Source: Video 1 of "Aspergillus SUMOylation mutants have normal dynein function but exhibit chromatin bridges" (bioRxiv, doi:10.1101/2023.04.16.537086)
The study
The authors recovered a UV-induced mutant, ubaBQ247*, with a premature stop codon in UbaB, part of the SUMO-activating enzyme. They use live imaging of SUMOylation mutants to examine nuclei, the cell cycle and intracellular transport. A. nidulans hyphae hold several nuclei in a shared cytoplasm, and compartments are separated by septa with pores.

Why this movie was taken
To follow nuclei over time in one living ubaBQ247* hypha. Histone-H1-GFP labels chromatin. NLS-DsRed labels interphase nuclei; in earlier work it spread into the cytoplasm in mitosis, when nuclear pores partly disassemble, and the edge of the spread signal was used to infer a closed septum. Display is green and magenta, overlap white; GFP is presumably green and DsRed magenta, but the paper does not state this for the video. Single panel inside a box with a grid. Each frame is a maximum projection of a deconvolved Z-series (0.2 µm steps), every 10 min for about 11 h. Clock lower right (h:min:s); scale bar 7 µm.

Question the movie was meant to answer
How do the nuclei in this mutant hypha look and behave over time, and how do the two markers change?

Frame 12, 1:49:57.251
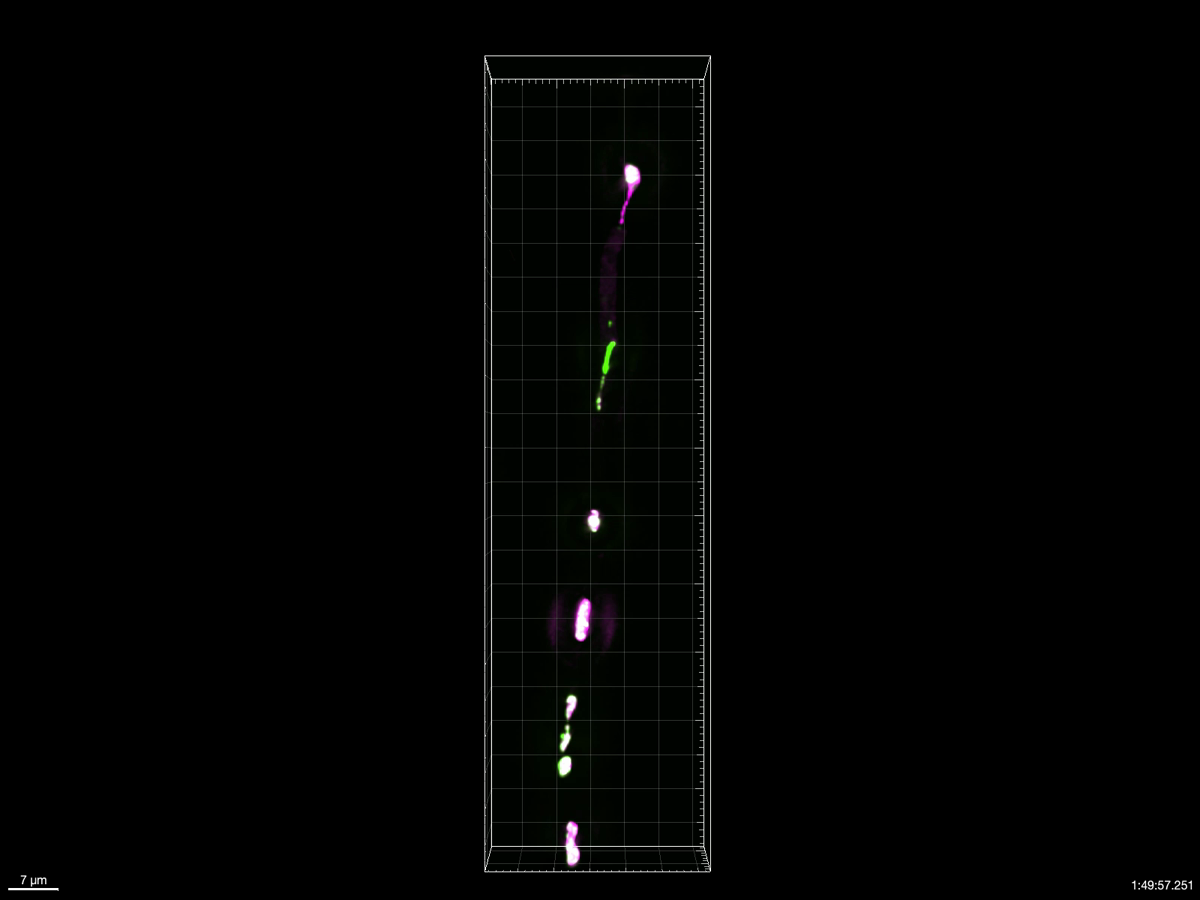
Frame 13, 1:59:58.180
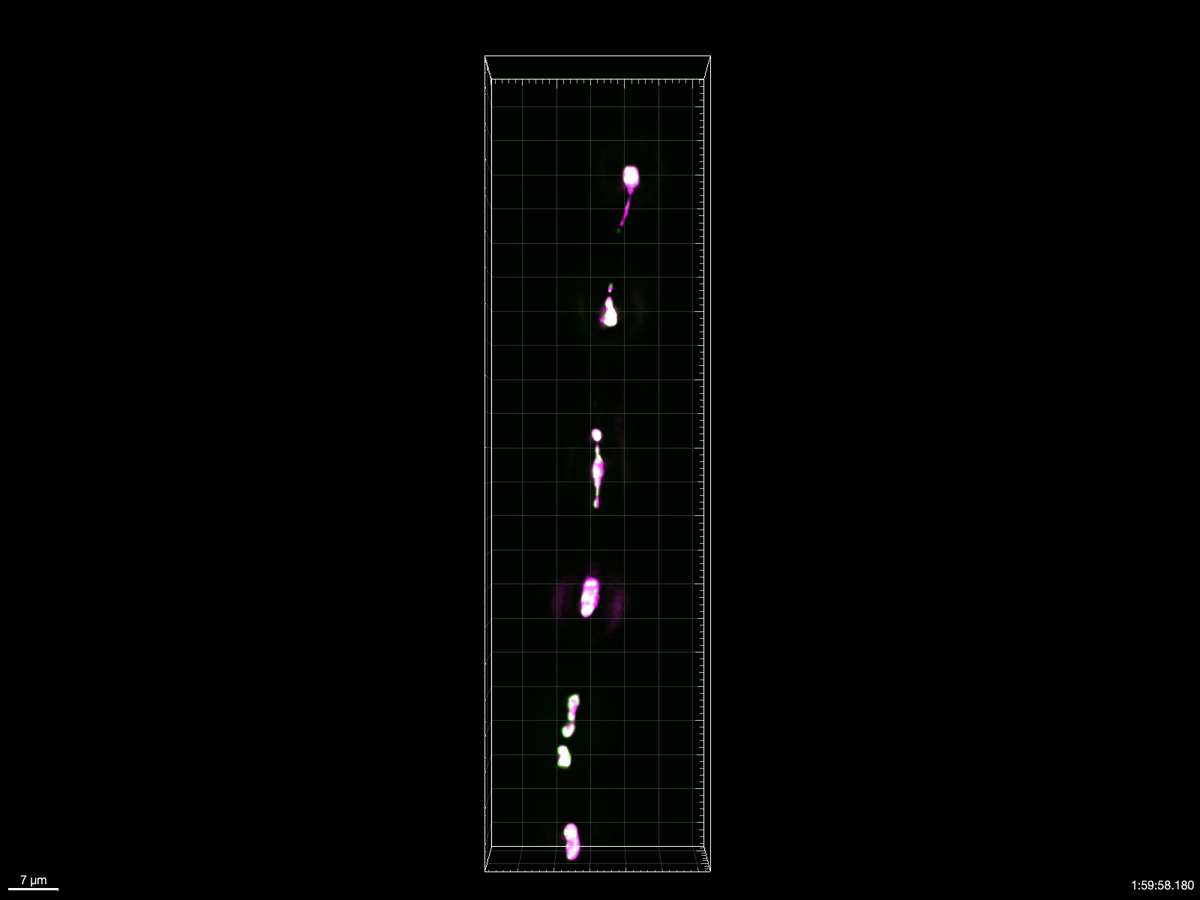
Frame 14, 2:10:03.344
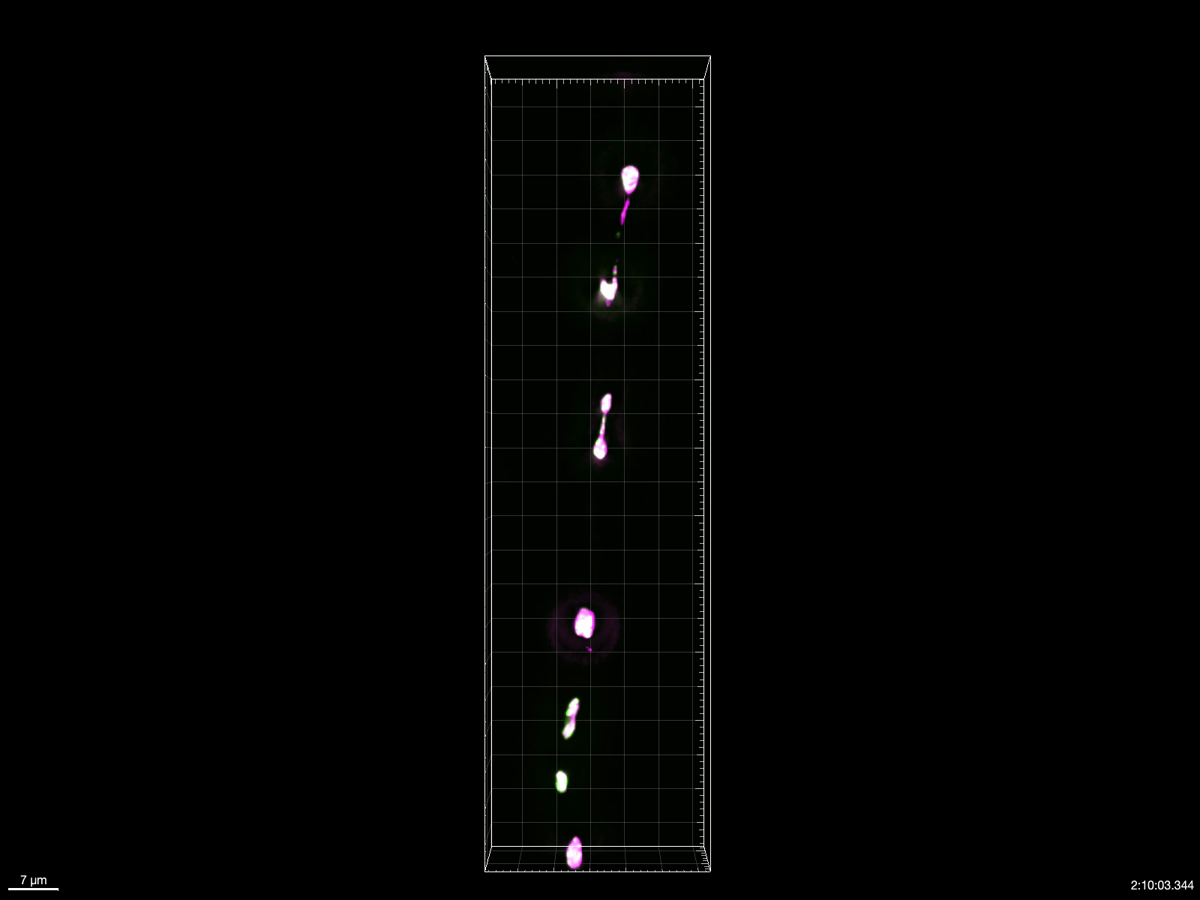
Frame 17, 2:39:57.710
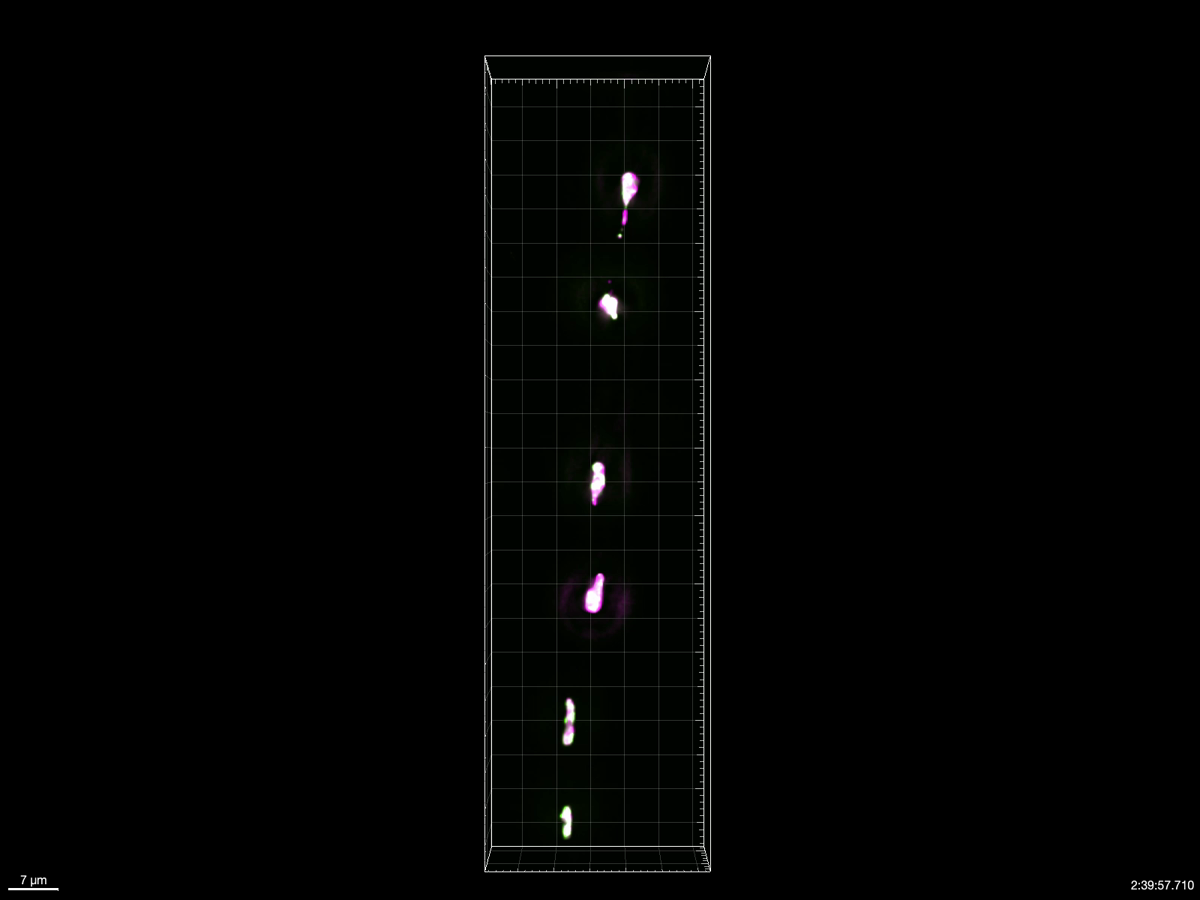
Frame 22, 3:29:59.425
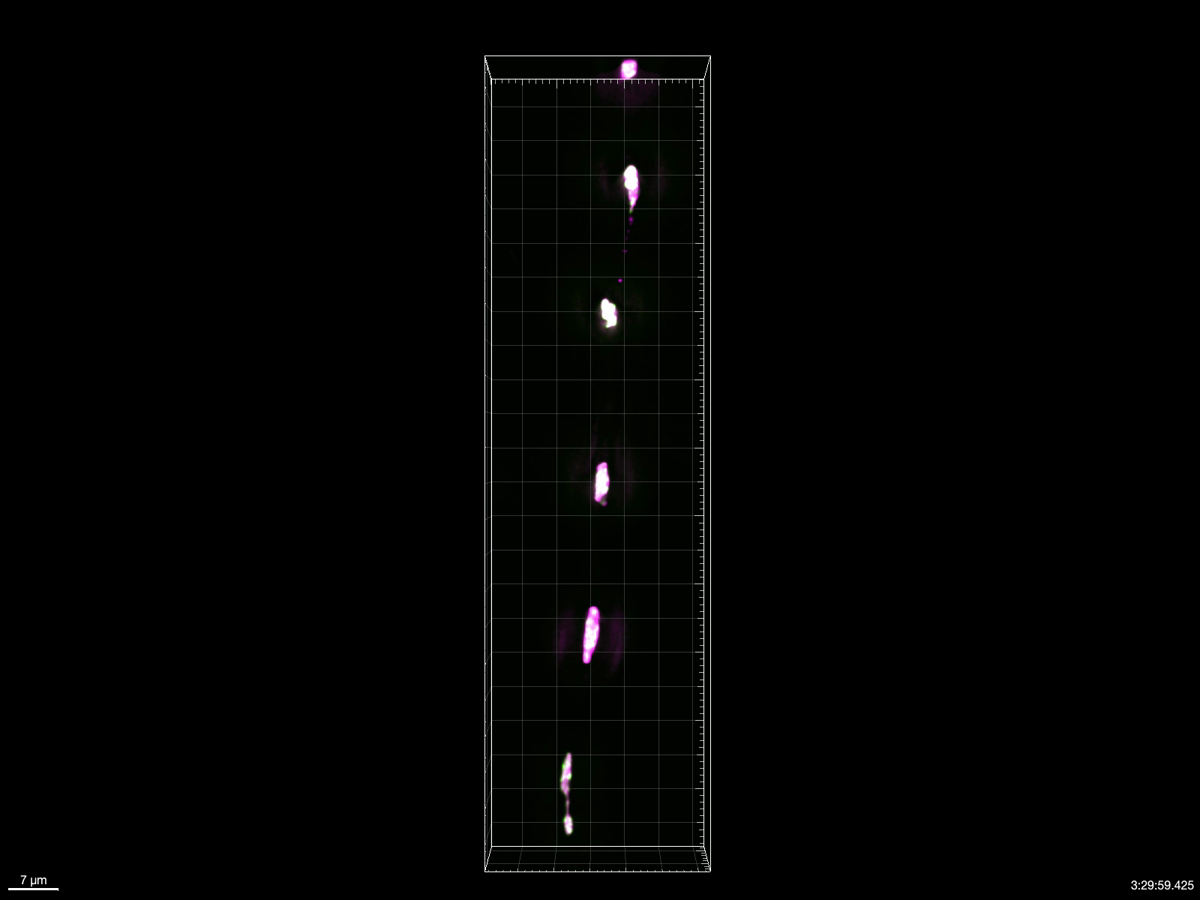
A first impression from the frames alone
A bridge lost during one partner's mitosis seems to reappear across the septum, then fades. Seen: in frames 12-13 only a rear stump remains. By frame 16 a beaded NLS-DsRed strand again runs most or all of the way to the nucleus ahead; it breaks up or thins by frame 17, and DsRed beads later lie beyond the old septum position (frames 19-22). Inference: a chromatin thread may have persisted undetected and been wrapped in envelope again after mitosis, or the stump may have threaded through a reopened pore and met a process from the other nucleus. Either would mean that nuclear contents can cross a septum again after it has isolated two compartments.

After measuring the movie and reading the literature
Cut-looking nuclear bridge briefly reappears across a septum
In one mutant fungal hypha, a thin nuclear bridge that looked cut at a closed cross-wall while one of its two nuclei divided was visible again for a single 10-minute frame, about 30 minutes after it first looked cut, and then broke up.

What is missing comes first. This is one bridge in one hypha, the reappearance lasts one frame, and no other movie exists. The tests that would settle it (single planes, a septum marker, photoactivated nuclear protein) cannot be run here. The persistence test that could be run was negative in two of three frames.

At the start the rear two nuclei are joined by a beaded bridge. When the front nucleus enters mitosis its NLS-DsRed fills the cytoplasm up to a sharp edge, from which the source infers a closed septum on the bridge and argues against a checkpoint preventing bridge cutting. The published panels end at movie frame 13, when the bridge looks cut. The movie goes on.

Seen. The bridge had a DsRed gap at the septum site in 8 of 10 frames before mitosis (p = 0.0012). The longest empty stretch between the nuclei is at most 12 px in 12 of 12 early frames. It is 52, 22 and 18 px in frames 13-15, 6 px in frame 16 and 41 px in frame 17; frame 16 is the only one of 55 postmitotic frames back in the bridged range. Its strand contrast is 54.6 against a largest null of 0.66, roughly half that of the intact bridge. A Histone-H1-GFP bead sits just ahead of the septum edge in 8 of 8 frames from 11 to 18, low in DsRed in frames 12-15 and then gaining it. The rear stump later reaches about 1 µm past the site.

Against continuity. With free choice of path no thread is detected between bead and front nucleus in frames 13 or 14; only frame 15 has one, at a GFP level reached in 0 of 44 later frames. In frame 16 a 0.8 µm gap remains at the septum itself, although the premitotic bridge had one like it.

Inferred. I lean to a bridge that survived pore closure as a thin thread and refilled (0.45), over two cut parts meeting without joining (0.35) and a new process through a reopened pore (0.15). Crossing of nuclear contents is not shown, because both nuclei carry the marker.

Pore closing at mitosis and opening in interphase is established, and nuclei in another fungus look split while passing septal pores. The nearest paper is the source, whose figures I checked for this experiment; it does not report the return. What is new is narrow: in this one example the septum closure should not be taken as the moment of cutting without the later frames. Raw Z-stacks of frames 12-18 would separate the first two readings.

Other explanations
1. The bridge was cut, and a tail from the returning front nucleus met or overlapped the bead and stump without true joining (0.35). For: no thread in frames 13-14, front-nucleus tail in frames 13-15, 0.8 µm gap in frame 16. Against: the intact premitotic bridge had the same gap.
2. A new nuclear process re-formed a link through a reopened pore (0.15). For: the rear stump does pass the septum site in frames 18-20. Against: in frames 13-15 the stump end stays at y about 224-228 and the growing tail belongs to the front nucleus; no comparable strand forms in 51 later frames (17-67).
3. Display, focus or drift artefact (0.05). For: projection, saturation, clipped blacks, single frame. Against: frame 16 contrast about 80 times the largest null; septum gap stable to a few pixels; related structures in frames 15 and 17.

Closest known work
Source preprint 10.1101/2023.04.16.537086 (opened) is nearest: same bridge, septum closure on it, and other bridges that survive mitosis. Left as new: this bridge is visible again across the septum site for one frame after the published panels end.
PMC8999480 (opened, passages): summarises Shen et al. 2014, septal pores held open by NIMA in interphase and closed at mitosis; same pore cycle, no bridge. Shen et al. itself not opened.
PMC13556228 (opened, passages): Podospora male nuclei pass septal pores and can look split while whole; same false split at a pore, but whole migrating nuclei, no mitosis or bridge.
PMC4492595 (opened, passages): Src1 and A. nidulans mitotic exit; no septum-spanning bridge in the passages.
PMC4855533, PMC12528419 (abstracts only): animal-cell bridge abscission and breakage.

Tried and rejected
The fixed-path thread test put frame 13 marginally above null; with free path choice and equal freedom in the nulls it is below null, so that hint is withdrawn. Contrast averaging for walls failed because blacks are clipped. Frames 41-42 could not re-mark this septum. Return of the bead into the rear nucleus in frame 19 was considered but the nucleus is saturated; GFP of 32-35 in frames 19-20 coincides with strong DsRed and is not counted as the bead. The automatic stump-tip trace was unreliable before frame 18. Faint DsRed was also seen once in a later frame at the frame-15 level (1 of 44), so DsRed alone would not establish the frame-15 link. Literature searches: checks.

